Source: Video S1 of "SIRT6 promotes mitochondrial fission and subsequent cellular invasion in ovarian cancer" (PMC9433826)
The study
The authors raise SIRT6 in cultured human ovarian cancer cells with an expression plasmid, or lower it with siRNA, and examine metabolism, mitochondria, the actin cytoskeleton, migration and invasion.

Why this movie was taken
It is the control half of a pair of live confocal recordings of mitochondria; the other shows PA1 cells overexpressing SIRT6. Here the cells are control (untransfected) PA1, a human ovarian cancer line derived from ascitic fluid. The only marker is Mitotracker Green, a dye that labels mitochondria, shown in green on black. There is one panel, with no second channel for the nucleus, actin or cell outline. No clock or scale bar is visible in the first and last frames, and the frame interval and total duration are not stated. The file was matched to Video S1 by its caption.

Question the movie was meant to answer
What are the shape and arrangement of mitochondria in a control cell, and how, if at all, do they change over the recording?

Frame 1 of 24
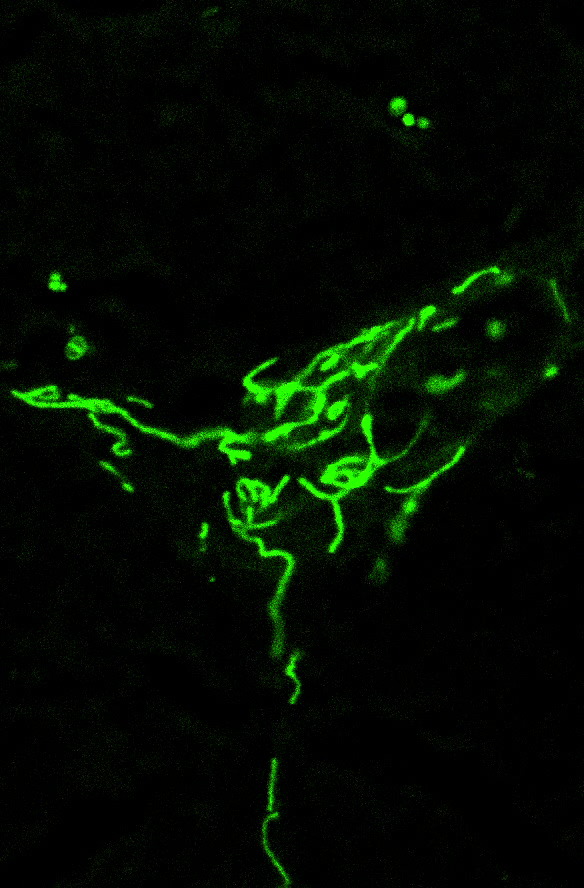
This control PA1 cell keeps most of its mitochondria as long, fused tubules, the form expected when fusion at least balances fission. In mammalian cells generally, mitofusins join the outer membranes and OPA1 the inner ones, while DRP1 cuts tubules apart. Kinesin and dynein carry them along microtubules, and actin helps anchor and divide them. Elongated mitochondria can share matrix contents and membrane potential and can supply ATP far from the cell centre. The recording sets the baseline for asking whether raised SIRT6 alters this balance.

The densest mitochondria form a branched mesh in the cell body, with curled, looped tubules beside it. Single tubules run out from it in two directions, one line continuing as separate segments, probably along microtubules in thin protrusions, although no membrane marker confirms the cell's outline. Breaks in that line may be real gaps between organelles or places where a tubule leaves the thin confocal plane, as the blurred mitochondria at the body's edge do. Short rods and a few isolated round bodies are also present; the latter could be swollen mitochondria, mitochondria of neighbouring cells or dye-loaded debris. Mitotracker Green reports mainly where mitochondria are and their shape, so its brightness here cannot be read as respiratory activity.

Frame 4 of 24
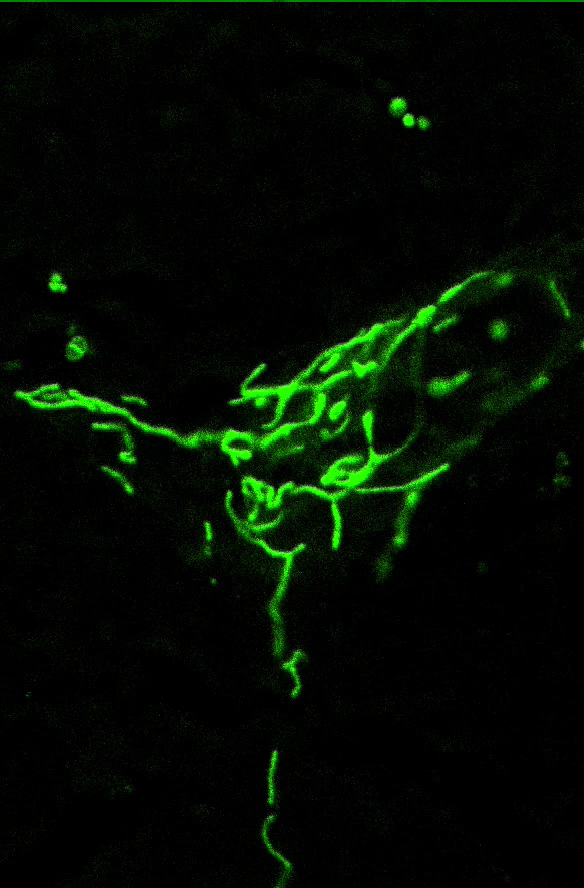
The cell is remodelling its mitochondrial network by bringing tubules into contact while its overall layout stays the same. Below the dense mesh, the long curved tubule shifts lengthwise toward the body until its end meets the branched tubule. On the other side, an arm of the curled tubule reaches the same branched mitochondrion, so three separate pieces now form one nearly continuous line. Motors on microtubules probably supply the movement, and end-to-end contact is a usual prelude to mitofusin- and OPA1-driven fusion. Fusion itself is unproven, because a matrix marker spreading between the partners would be needed to distinguish it from touching or overlap.

A hooked tubule beside the mesh has also closed into a ring-like loop, and a short tip now projects at the bend leading into the lower protrusion. Farther out, two segments that nearly touched have drawn slightly apart, so they were probably separate organelles. A faint, thin tubule now traces farther around a dark area, possibly by extending or by entering the focal plane.

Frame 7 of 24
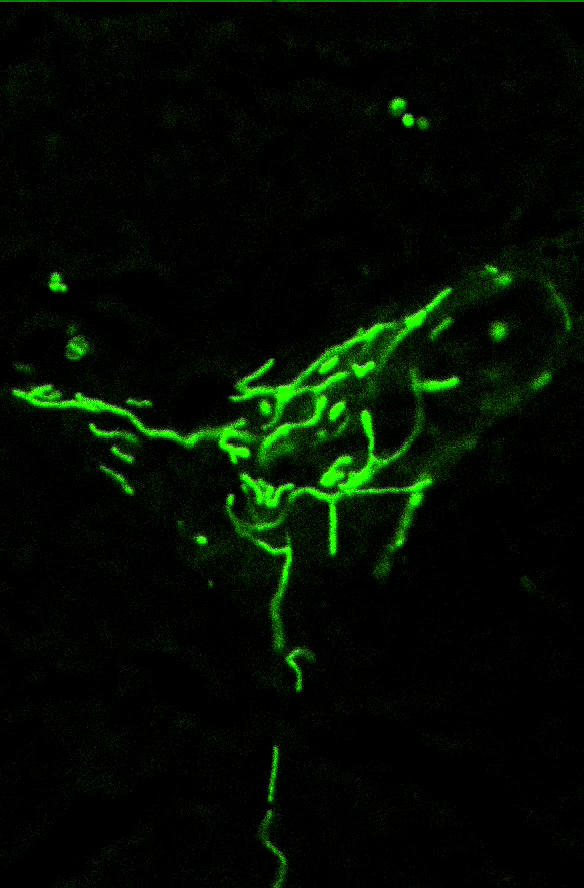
The cell makes and loses mitochondrial contacts quickly while its overall network persists, so many joins are probably transient touching rather than stable fusion. The line reported earlier shows this: small gaps open at both ends of the branched tubule, then nearly close again. The long curved tubule meanwhile keeps sliding inward, its outer end drawing back, as expected if motors pull whole organelles. The ring-like loop has reopened into a hook, so its closure was reversible and may have been only contact or overlap.

In the side group of short mitochondria, a bent tubule becomes two pieces and stays apart, a candidate DRP1-driven fission, although two touching organelles could also have separated. The upper tubule's far end has also shortened or left the focal plane. Around the dark area, the thin tubule loses its faint upper stretch but brightens elsewhere, while a blurred mitochondrion beside it sharpens into a rod that meets it; both changes partly reflect movement into or out of focus.

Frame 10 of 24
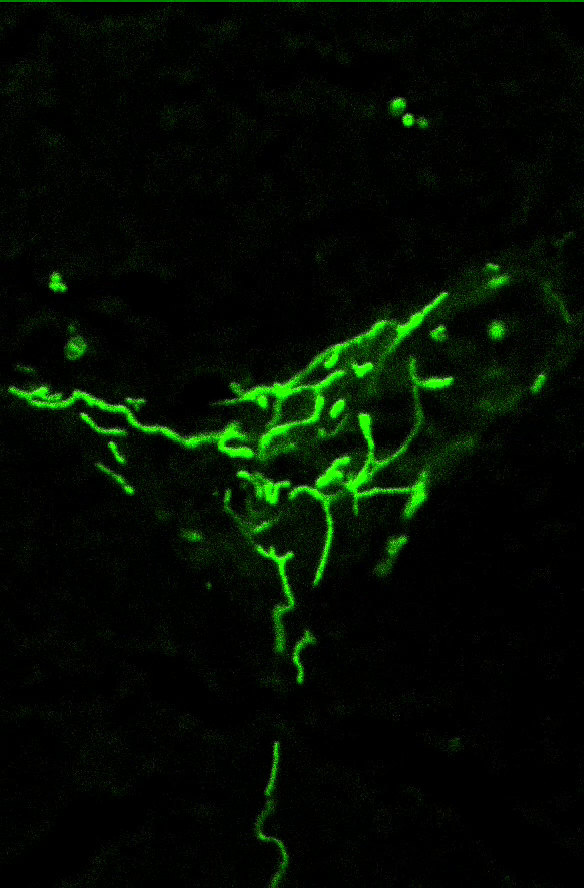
The cell is now reshaping individual mitochondria as well as shuffling their contacts, with tubules growing and sprouting while the overall layout holds. Below the mesh, the side branch of the branched tubule barely changes at first, then in the last step abruptly lengthens by about half, thins and bends toward the lower protrusion. At the mesh's edge, the angled tubule folds back before a thin process reaches out. Both resemble dynamic tubulation, in which KIF5B pulls thin tubules out of mitochondria along microtubules in other mammalian cells and their later fusion helps build networks (PMC7478960); no motor is labelled here.

At the root of the lower protrusion, the tubule gains short prongs and then a sharp kink, while its link to the curved tubules thins and their arc is reduced to a short piece. Opposing motor and anchoring forces could explain this. On the far side, a beaded tubule separates into two pieces, possibly by fission, and a short rod folds into a compact hook, though part of this could be tilting out of the focal plane.

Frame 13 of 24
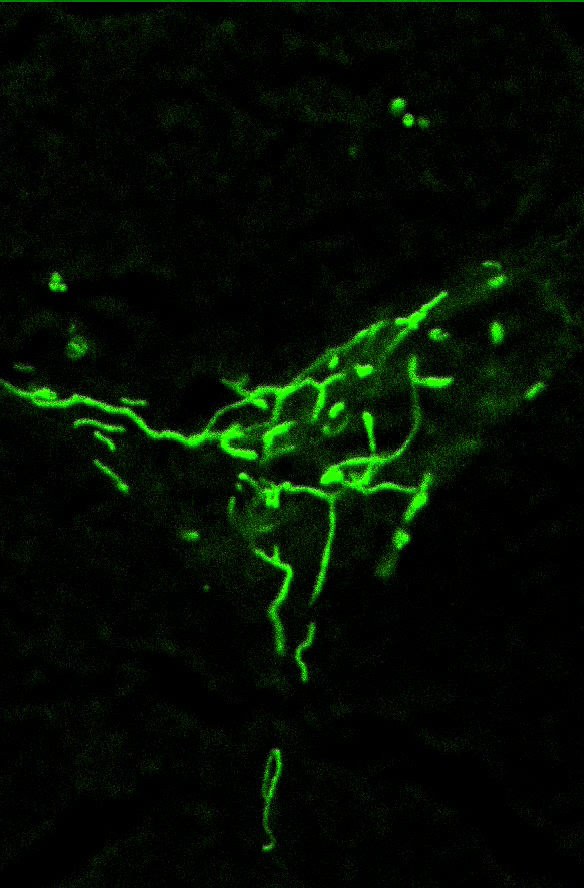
The network gains links and loses one. The thin process that emerged from the mesh's edge swings toward the long side tubule, reaches it and stays in apparent contact, supporting the idea that tubulation builds connections, though fusion remains unproven. Nearby, an arm of the dense cluster reaches the foot of the tall curved tubule, parts slightly, then runs into it as one continuous line. Meanwhile, a closed loop within the mesh thins on one side and then opens, a candidate DRP1-driven fission or a pulled-apart contact. The branched tubule rejoins the curled cluster, while its side branch advances with a brief pullback and narrows the gap to the short segment ahead.

In the outer part of the lower line, the wavy mitochondrion slides toward the cell body until its end meets the straight rod, then passes alongside it. Its free tip first shows beside the rod; next the two tips come together, so the pair encloses a narrow loop. Two organelles overlapping fits this better than one folding up. Dynein probably pulls the outer one inward while the rod stays almost still.

The rod that had folded keeps a hooked shape, favouring bending over swelling.

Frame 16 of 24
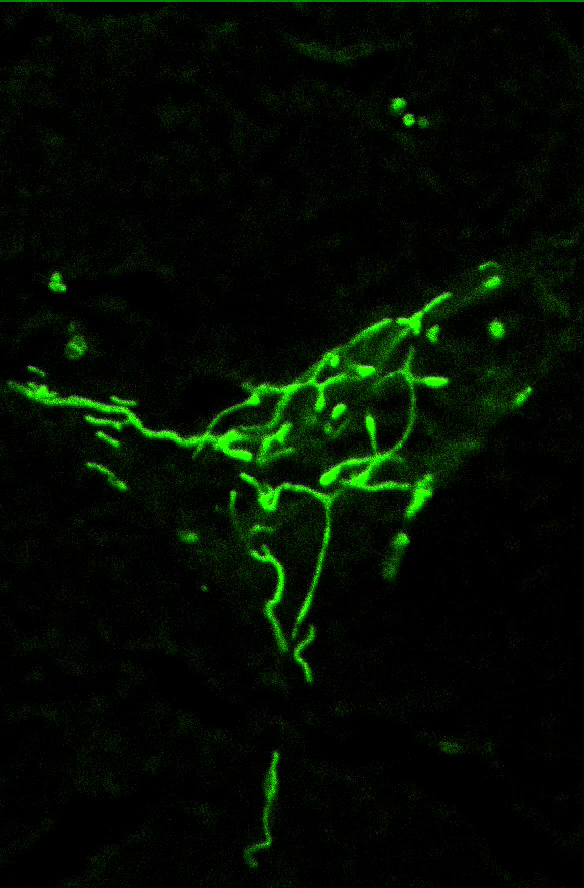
The cell keeps extending tubules across its network, but these extensions do not always end in a join. The thin process that had reached the long side tubule now crosses it, with its tip showing on the far side. Its earlier contact, which I took as support for tubulation building a link, may therefore have been only crossing or overlap. The branched tubule's side branch now grows steadily until its tip lies alongside the short segment ahead, rather than clearly meeting its near end; it is thinner than before it grew, as expected if it is being drawn out. Across the mesh, the tall curved tubule puts out a thin branch from near its top toward a short mitochondrion, probably drawn out by a motor, though a tubule entering focus could look similar.

In the lower line, the two overlapping mitochondria slide partly apart: the outer one's far end quickly moves outward, the rod's inner tip reappears beyond the overlap, and the loop between them narrows to a thickening where they still lie side by side. This reversal shows that their overlap can shift, and suggests outward pulling, perhaps by kinesin, or release of a restraint.

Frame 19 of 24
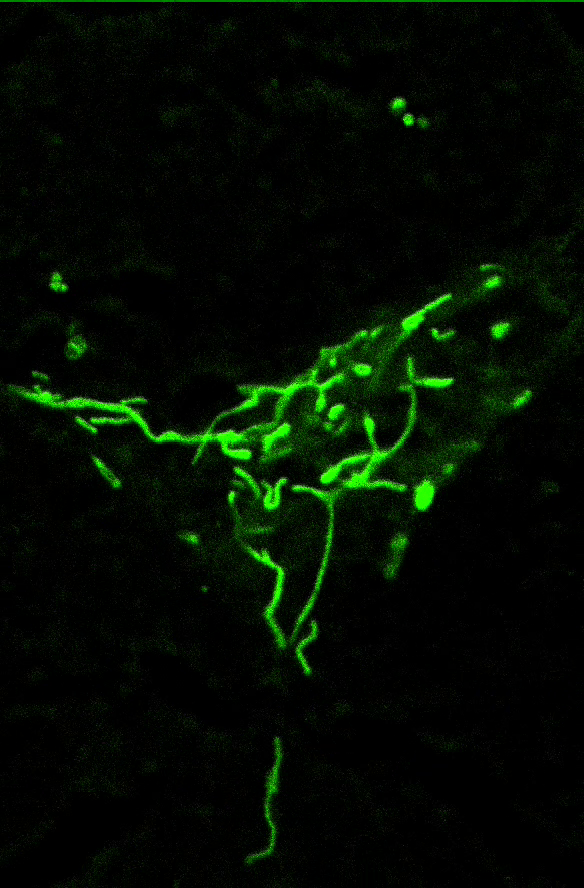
The cell breaks some mitochondrial links while gathering others onto a long tubule. The branched tubule stays joined to the curled mitochondrion until, by this frame, a gap abruptly opens within the connecting arm, leaving a short stub on the curled piece. That suits DRP1-driven fission, although a touching end pulling away would look the same. Along the mesh's upper edge, a smooth tubule shortens and becomes beaded, possibly by constriction and fission, or by partly leaving focus. At the opposite edge, an irregular mitochondrion becomes compact and rounded; contraction, swelling or tilting could explain this. In contrast, two short mitochondria flanking the long side tubule each bring one end against it and look joined to it by this frame, which could be docking, fusion or overlap.

The thin branch of the tall curved tubule is reduced to a stub, so this extension was probably reversible. Meanwhile, the kinked tubule at the root of the lower protrusion regains a thin connection toward the arc beside it. Farther out, the rod in the overlapping pair creeps toward the cell body and the line straightens near it, probably under motor-generated tension.

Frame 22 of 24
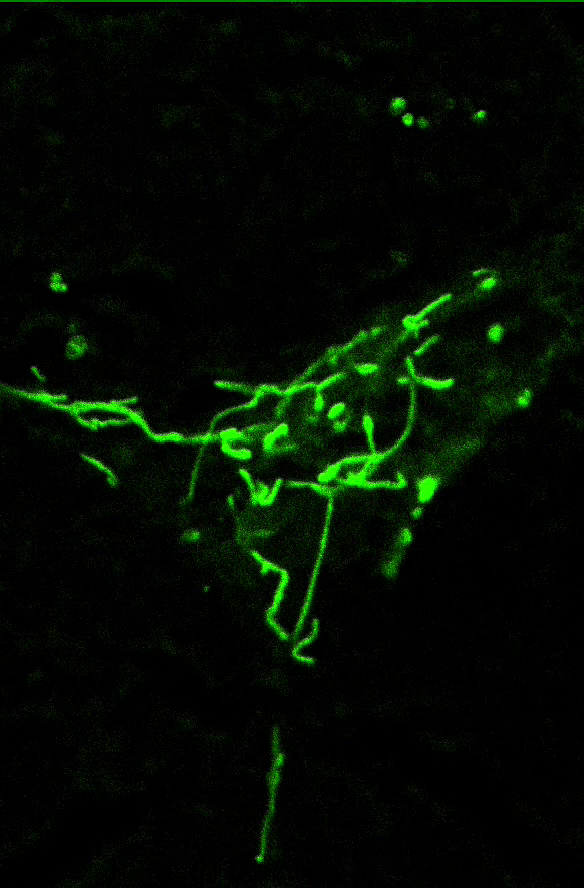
The cell continues to make and break mitochondrial contacts without losing its tubular network, and some contacts last while others are brief. The hooked rod opens out, and a straight rod, probably the same one, meets the tip of the tall curved tubule in one apparent line; then a gap opens. In other cells, such "kiss-and-run" encounters can exchange some contents (PMC3359327), but here simple touching is equally possible. The tall tubule's side branch also shoots out again and retracts, so this region is probably pulled repeatedly.

The break between the branched and curled mitochondria, which I took as suited to fission, closes in the very next frame before reopening; that favours loose contact over a lasting cut. The curled piece instead meets its short neighbour. The long side tubule sends out a thin arm that reaches the short mitochondria beside it. With one of them already against the tubule at its other end, they now close a ring, a new loop in the network if the contacts are fusions.

Meanwhile, the thin process crossing the side tubule grows farther outward, probably along a microtubule. The thin link from the kinked tubule to its arc fades again. In the lower line, two separate inner ends come into view where the pair overlaps, supporting two organelles side by side, and the outer one's bent foot swings into line. The tubule nearer the body folds its outer end into a hook.

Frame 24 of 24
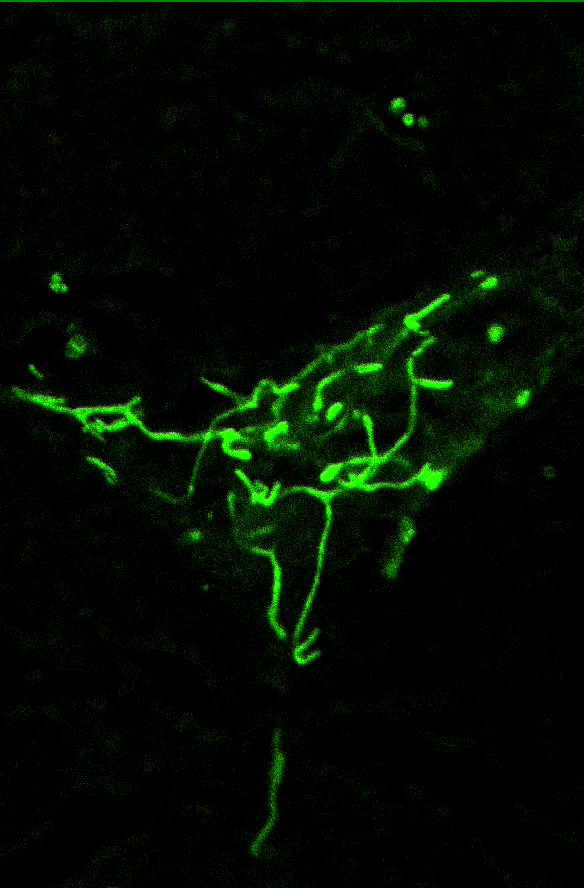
The cell ends the recording by gaining contacts and losing a junction, while keeping its tubular network. The branched tubule meets the curled piece again, and its opposite arm extends until it reaches the compact mitochondrion at the body's edge; both contacts persist in the last two frames. The ring that short mitochondria formed with the long side tubule also holds, as does the line joining the dense cluster to the tall tubule. The tall tubule regains its separated rod, supporting repeated touching. In the mesh, a three-way junction comes apart: the outer arm separates from the main tubule and keeps the short stub it already shared, so the two remain as one curved piece. A single fission beside the junction could do this, as could the parting of an overlap; no new fusion is needed.

The thin process crossing the side tubule turns sharply at its tip and extends in the new direction, perhaps as its motors switch microtubules. The kinked tubule straightens and reconnects to its arc, probably under renewed tension.

Across the recording, this control cell keeps elongated mitochondria while individual tubules move, bend, extend and exchange contacts. One cell without a fusion assay cannot establish fusion or fission rates, or SIRT6's effect.

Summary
This control PA1 cell maintains a network of long mitochondrial tubules while continually moving and reconnecting its parts. In mammalian cells, microtubule motors position mitochondria, mitofusins and OPA1 fuse them, and DRP1 divides them. Mitotracker Green shows only the organelles' shape and position, so these molecular roles are inferred.

The cell starts with a branched mesh and tubules running into two probable protrusions (frame 1). By frames 4–7, tubules meet end to end, separate and slide, and a ring-like loop reopens. From frames 9–17, a branch of one mitochondrion lengthens toward the lower protrusion and then holds its position, probably pulled by motors. Over frames 10–24, a thin process leaves the mesh, crosses a neighbouring tubule and finally turns. In the lower line, two mitochondria meet and slide past each other by frame 13, then shift partly apart by frame 19 while still overlapping. Some contacts break and re-form within a frame or two (frames 19–24), but others last: an arm of the dense cluster stays in line with the tall tubule (frames 13–24), and short mitochondria gather on the long side tubule and close a ring with it (frames 16–24). The mesh covers about a quarter less area by the end. Tubules outside it keep their brightness, so bleaching alone is unlikely to explain this, but movement out of focus could. Real times are unknown.

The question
The movie answers the question partly. In this cell, most mitochondria are elongated and often branched: they form a mesh in the body, extend as lines outward, and coexist with short rods and compact forms (frame 1). This general arrangement persists to frame 24, without wholesale fragmentation or collapse. Individual tubules change considerably: one branch lengthens (frames 9–17), two mitochondria slide past each other and partly back (frames 10–19), one rod bends into a hook (frames 9–19), and contacts repeatedly appear and disappear, with a few lasting to the end. The movie cannot separate fusion from touching, or fission from separation or loss of focus. One cell without timing cannot give typical morphology or rates, and it cannot show SIRT6's effect.

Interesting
1. Two mitochondria in the lower line slide past each other and partly back (frames 10–24). A free tip beside the rod (frame 12) and two inner ends (frames 21–22) favour two organelles over one that folds. Opposing motors on parallel microtubules could cause this. I am confident of the overlap, moderately confident that they are separate, and unsure of the cause. Photoactivating matrix GFP in one would test separateness; co-imaging microtubules, then acutely inhibiting dynein or kinesin, would test the cause.

2. A branch lengthens about 2.6-fold toward the lower protrusion (frames 9–16), starting abruptly after eight frames of little net change. Its dye per unit length falls by nearly half by frame 18, while other tubules keep theirs, so it thins as it grows. This could be kinesin-driven tubulation that extends mitochondria toward the periphery, as KIF5B does in other cells (PMC7478960). I am confident of the lengthening and thinning and moderately confident of motor pulling. Microtubule labelling and KIF5B depletion would test it; z-stacks would show whether the branch gains length or partly enters the focal plane.

3. A short rod stays at the side of the tall curved tubule in every frame from 7 to 24, unlike the brief end contacts. It could be a fused branch, a tethered neighbour or simple overlap. I am confident that the association lasts, but not that the matrices connect. Photoactivating matrix GFP in the rod and watching whether it enters the tubule would distinguish these.

